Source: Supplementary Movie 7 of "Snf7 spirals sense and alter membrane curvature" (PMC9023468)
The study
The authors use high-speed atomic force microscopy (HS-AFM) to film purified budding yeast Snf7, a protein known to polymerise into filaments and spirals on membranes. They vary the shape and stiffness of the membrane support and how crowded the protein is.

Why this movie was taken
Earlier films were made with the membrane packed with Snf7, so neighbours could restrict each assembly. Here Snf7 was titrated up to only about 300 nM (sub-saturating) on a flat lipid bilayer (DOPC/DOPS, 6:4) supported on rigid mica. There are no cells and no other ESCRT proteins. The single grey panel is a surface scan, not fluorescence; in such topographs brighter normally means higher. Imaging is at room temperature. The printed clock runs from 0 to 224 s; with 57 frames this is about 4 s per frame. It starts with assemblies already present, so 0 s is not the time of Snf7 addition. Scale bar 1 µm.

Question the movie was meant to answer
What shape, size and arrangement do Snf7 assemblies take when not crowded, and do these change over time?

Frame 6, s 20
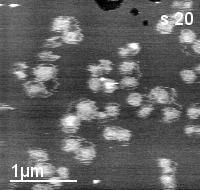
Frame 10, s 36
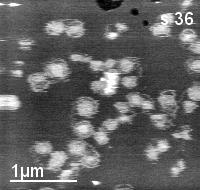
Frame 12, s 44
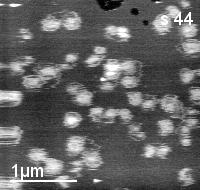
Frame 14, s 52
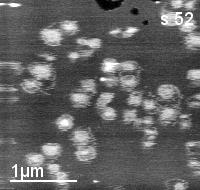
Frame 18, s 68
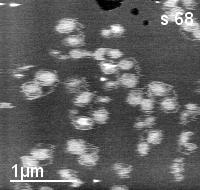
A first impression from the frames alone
Linkers look C-shaped and tend to keep one side relative to the two coils, perhaps even after a pair breaks. Seen, by eye and in selected scans: the linker usually runs round the outside of both coils like a belt and does not cross the gap as an S. In the far-left pair, walking from the brighter to the looser coil, the arc is on the left at 48, 68, 112, 136, 168 and 184 s. It is still on the left at 208 s, when the coils have changed places. The lower-left pair (92, 124, 136, 216 s) and the upper-left pair (80, 112, 144, 176 s) mostly agree; the ring at 152 s in the upper-left pair is an exception. The pair made by the tall disc's former partner keeps the arc on the right from large to small (88, 92, 96 s). That is what a break of the original tall-to-partner filament (arc on the left at 12 s) would predict, and the tall disc's own new partner appears to have it on the left (164 to 176 s). Inference: the filament bends in only one direction, so twin coils would be wound as opposite spirals from the two ends of one polar filament, and daughters would inherit the sense. This would revise the idea that slack freely changes sides.

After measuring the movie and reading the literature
Twin spirals keep their linker on one side
In six tracked pairs of coils of the membrane protein Snf7, the strand joining the coils nearly always stayed on the same side of the pair, and after three breaks the five new pairs that could be followed mostly showed it on the inherited side, as expected if the filament bends in only one direction.

Some needed tests could not be run: no other opened movie resolves the linker, the scan axis was never rotated, and the turns inside the coils cannot be traced. All that follows rests on one movie and one scorer.

Snf7 filaments on a flat bilayer wind into twin coils joined by a strand. The first reader saw the strand run round the outside like a belt and keep its side, perhaps even after a break.

I tracked six pairs and turned every scan so that the line from one named coil to the other pointed the same way. Median images of four pairs show one belt on one side, faintly in the far-left pair. In mirrored, shuffled scoring these four had the belt on the same side in 126 of 131 readable scans, and two more gave 9 of 9 and 22 of 22. The lower-left pair was not truly blind. An automatic index agreed for three pairs but failed for the labelled lower-left pair (10 of 38) and was near chance in crowded ones (5 of 11, 10 of 23). Scan direction does not explain the pattern: two pairs ranged through about 250 degrees, and 15 of 16 scans that contradict a fixed east rule followed the pair. Loops round the smaller coil at 152 and 164 s are real exceptions; slack can sit there as a loose turn.

Three breaks could be followed. If each half rewinds its cut end with the same bending sense, the new linker should keep its side seen from the surviving coil. Five of five followed daughters agreed: 10/10, 6/6, 6/6, 5/6 and 7/7 scored scans. Another 29 daughter scans were unreadable, the sixth daughter was not followed, and I had seen the daughters before scoring them. Inheritance is therefore likely rather than proven.

The source paper already draws the main conclusion from this movie: doublets are C-shaped, none is S-shaped, and the filament bends one way (Fig. 5b). It also shows splits (Fig. 5f). I found no statement of linker side against coil identity, or of inheritance. Both are geometrical consequences of its model, so this is a time-course check, not a new mechanism.

The cause, a fixed bending sense, is inferred from the belt. Opposite spiral hands in the twin coils and a polar filament are untested. Mirror coils might help explain why left- and right-handed ESCRT-III spirals occur together in cells (PMC4073282); that is speculation here.

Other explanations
(a) Scan-direction visibility bias, about 7% as the main cause. For: most arcs lie in the E/N/S half (52/39/39, west 3), a fixed direction already fits 0.89, and V and right-hand pairs hardly rotate. Against: 15 of 16 scans contradicting an east rule follow the pair; tall-disc arcs lie north then west. (b) Side switching at random, under 2%: 126/131, 9/9, 22/22. (c) S-linkers or curvature reversal, under 3%: single belts in medians, none in re-inspected scans; not every pair in the field was examined. (d) Identity swaps or observer expectation, about 6%: swaps alone would scramble the side; mirroring limits expectation, but tracking was not blind and one scorer did both. (e) Daughter agreement by chance: 1/32 if the five are independent; the two daughters of one break are scored against one parent.

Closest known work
Nearest: PMC9023468 (opened, source): same C-shape and one-way bending from the same movie. Left as new: side persistence per tracked pair and the daughter test. PMC4073282 (opened, passage on hand): left- and right-handed ESCRT-III spirals in one field in cells; linkage of mirror coils not raised in the passage read. PMC11919738 (opened, searched passages): Vipp1 filaments curl anticlockwise into spirals; no twin coils in passages read. PMC4720517 (opened, searched passages): Snf7 protofilament structure and its curved form; nothing on doublets there. Searches 18-20, 23, 24, 30, 34, 35 gave nothing nearer by title and opening.

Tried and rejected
The automatic index was not relied on for the lower-left pair (10/38 left; printed label opposite) or for crowded pairs (5/11, 10/23), where it went against or gave no support to the eye score. It was not run on the last three daughters. Lower-left scans before 76 s were left out (identity ambiguous at 72-76 s). The coil near the tall disc's partner at 56-76 s was not scored. The bottom-centre pair was dropped (six scans, no clear belt). A bright/loose or large/small rule was rejected: side runs opposite ways between pairs, so only identity matters. Movie 9 could not serve as a repeat.

